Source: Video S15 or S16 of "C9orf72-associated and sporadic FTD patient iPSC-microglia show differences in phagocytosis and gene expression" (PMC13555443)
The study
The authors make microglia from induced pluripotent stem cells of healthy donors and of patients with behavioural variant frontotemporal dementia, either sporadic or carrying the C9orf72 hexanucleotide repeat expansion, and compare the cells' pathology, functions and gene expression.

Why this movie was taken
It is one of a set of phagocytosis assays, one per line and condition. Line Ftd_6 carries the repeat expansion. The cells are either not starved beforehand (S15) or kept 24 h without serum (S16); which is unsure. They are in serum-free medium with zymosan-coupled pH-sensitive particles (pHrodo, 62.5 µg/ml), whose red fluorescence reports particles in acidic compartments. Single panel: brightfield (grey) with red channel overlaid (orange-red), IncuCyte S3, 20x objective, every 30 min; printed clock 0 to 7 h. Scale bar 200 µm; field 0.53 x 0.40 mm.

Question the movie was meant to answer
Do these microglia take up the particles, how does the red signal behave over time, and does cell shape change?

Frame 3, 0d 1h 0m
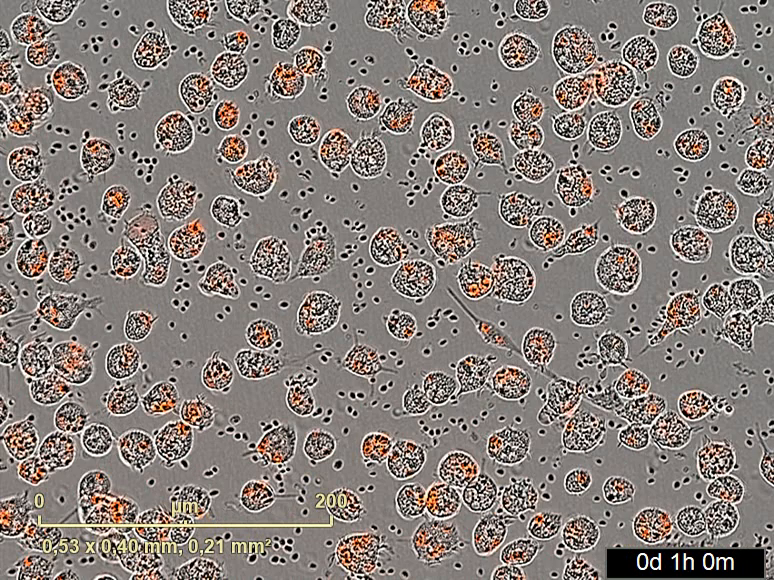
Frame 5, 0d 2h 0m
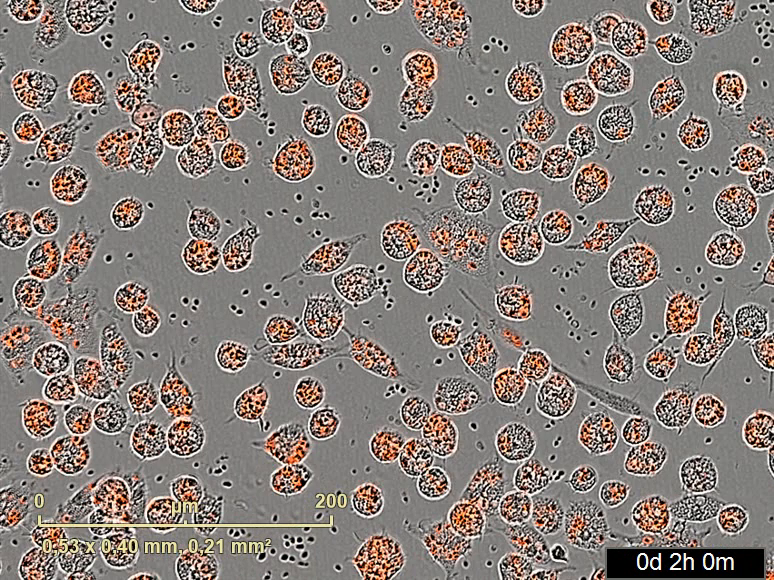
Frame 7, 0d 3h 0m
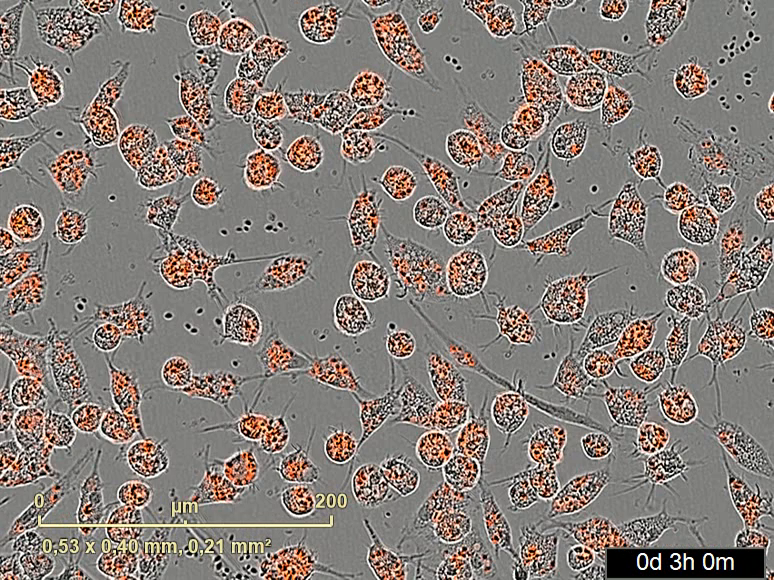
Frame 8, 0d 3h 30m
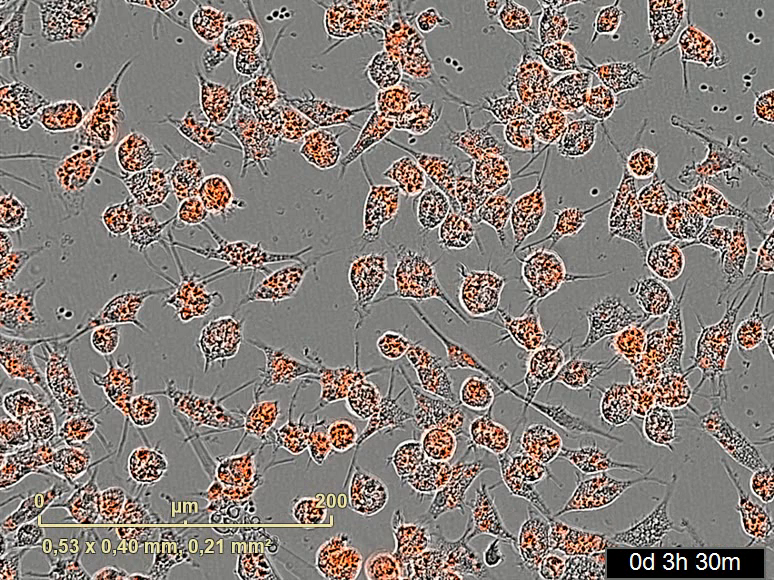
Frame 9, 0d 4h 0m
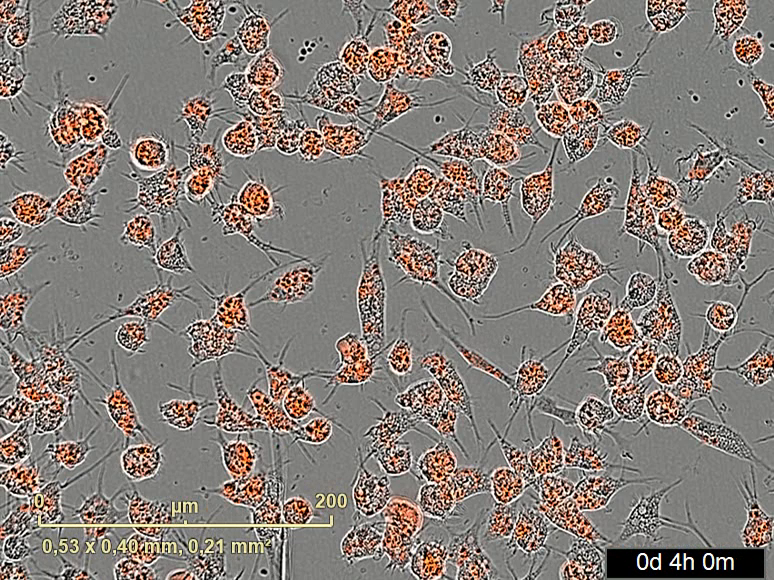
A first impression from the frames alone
Three-step shape sequence after one meal: smooth and round, then spread and polarised, then compact and spiny. The cells are mixed and partly spiky at 0 h. They are rounder and smoother at 1 h, become widely angular or spindle-shaped at 2.5 to 3.5 h, and many are compact with radiating spikes from about 4.5 to 7 h. The late state is not a return to the starting state, and most cells switch within about an hour, after most uptake has already occurred. The background predicts no such order. Inference: phagocytosis may hold the actin cortex in a rounded state, and release from feeding, a delayed Dectin-1/TLR2 response or a secreted signal may then drive spreading. Recovery from the particle and medium addition could produce the same sequence.

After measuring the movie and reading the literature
Round microglia sprout processes after eating particles
Lab-grown human microglia given yeast-derived particles are mostly round while they eat, and grow long thin processes two to four hours later, usually once most of the particles around them are gone; what triggers the change is untested.

Microglia given zymosan particles do change shape in order, but I can confirm one switch rather than three steps, its cause is untested, and the paper already states it. The test that the interpretation needs, wells without particles, is not among the movies.

In the main movie most scored cells are round while particles are plentiful: 7 of 9 at 1 h and 7 of 8 at 2 h. At 3.5 h, 1 of 9 is round and 6 of 9 carry several spines. Process length per unit of cell body rises from 2.2-2.7 at 1.5-2 h to 11.3 at 3.5 h, while body cover stays at 0.42-0.45. Red area is half-maximal at 1.5 h, before the switch.

The other steps fail or weaken. Cells were already mostly round at 0 h (6 of 9), and the elongated fraction barely moves by 1 h (0.13 to 0.10); clear initial rounding was measured in 1 of 6 movies (mmc9). Spines and spreading begin together, and elongated cells return at 6.5-7 h, so a distinct compact, spiny stage was found in 0 of 6. Processes do shorten partly late in the main movie (11.8 to 7-9) and in mmc9 (12.3 to 6.1), but hardly in mmc13. Drift was not measured and cells were not tracked.

Outgrowth repeats clearly in 3 of 5 other movies (mmc3, mmc4, mmc9), late and smaller in mmc18, and not clearly in mmc13, which was ramified from the start. Two of the three clear repeats are a listed control line (by file order), so the behaviour is not peculiar to the C9orf72 expansion.

Is it release from feeding? In mmc18, particles stay in excess and half-rise comes at 4.5 h, against 2.5-3.5 h in the four that start round. But that is one movie, its processes are undercounted near particles, and spines are visible beside uneaten particles. mmc13 does not fit. Local particle number does not predict shape in the main movie, and in mmc18 the relation runs the wrong way. Redder cells tend to be rounder, which argues against a simple load trigger. Recovery from the change to serum-free medium remains open. The proposed actin, receptor and secreted-signal mechanisms cannot be judged from these data.

The paper says that fluorescence rises first and processes then increase in number and length; Figure 6A shows 0, 1, 3 and 5 h, without shape measurement. Rounding of iPSC microglia on bacterial particles is published (PMC12872402). What remains is timing, partial late shortening and an unproven link to particle supply. I score it low.

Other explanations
1. Recovery from medium change, serum-free medium, temperature and handling (about 0.3). For: particles come in serum-free medium; microglia without serum are described as branched; no unfed movie. Against: outgrowth is slow, and mmc18, handled alike, is late. Not excluded.
2. Fixed-delay receptor programme or secreted signal, independent of particle depletion (a version of the main reading, at least as likely as depletion). For: 4 movies switch within one hour-wide window. Against: mmc18 delay. A per-cell load trigger is not supported: redder cells are less elongated or rounder (axis ratio vs red, rho -0.17, p=0.08, main 2-3.5 h; -0.21, p=0.04, main 4-7 h; -0.41 mmc18; -0.29 mmc9; solidity vs red 0.30, p=0.001, main 2-3.5 h). Spreading also thins the signal, so this is not decisive.
3. Crowding, field shift or segmentation (about 0.1 for the main switch). Against: main body cover is 0.42-0.45 from 1 h while processes rise about fourfold, and crops show it by eye. For: cover rises in mmc3, mmc9 and mmc13, drift and focus were not measured, cells were not tracked. For the third stage, small n makes this rival serious.

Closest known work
PMC13555443 (source, opened) is nearest: uptake first, then more and longer processes. Left as new: only the timing numbers, partial late shortening, and an unproven relation to particle supply.
PMC12872402 (opened in passages): human iPSC microglia, ramified or elongated at rest, become rounded or amoeboid on S. aureus bioparticles (measured at 4 h). Same: shape change with particles. Differs: one fixed time, bacterial particles, no later re-extension in the passages read.
PMC6427835 (opened in passages): amoeboid phagocytic versus branched non-phagocytic microglia, Galectin-3 and actin; cites branched form without serum. No sequence after a meal in the passages read.
PMC10121169 (opened in passages): C9orf72 iPSC microglia, pHrodo zymosan live imaging; cell area and branching compared between genotypes, no post-meal shape sequence in the passages read.
PMC10279871 and PMC6130048, opened in passages: phagocytosis assays, no such sequence in those passages. Other hits seen as abstracts only.

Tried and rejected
First segmentation merged cells and was replaced. A check stopped at the third movie with no isolated cells; a check used watershed pieces instead, and n falls to 0-6 late in mmc3, mmc4 and mmc13, so their per-cell values were not used. Drift/focus script crashed and was not rerun. Load and local-particle tests gave no support for a local trigger. The mmc18 area-versus-local-particle correlation (rho -0.55) was discarded because particle clumps are segmented as small bodies. Late frames of main: solidity falls with local particles (rho -0.27, p=0.006), but very few particles remain. The three-stage reading was dropped after the crop scoring. An initial 'cells round up to feed' headline and a '5 of 5' repeat count were narrowed on checking. Main is probably mmc17, hence S15 (inference from listing order).

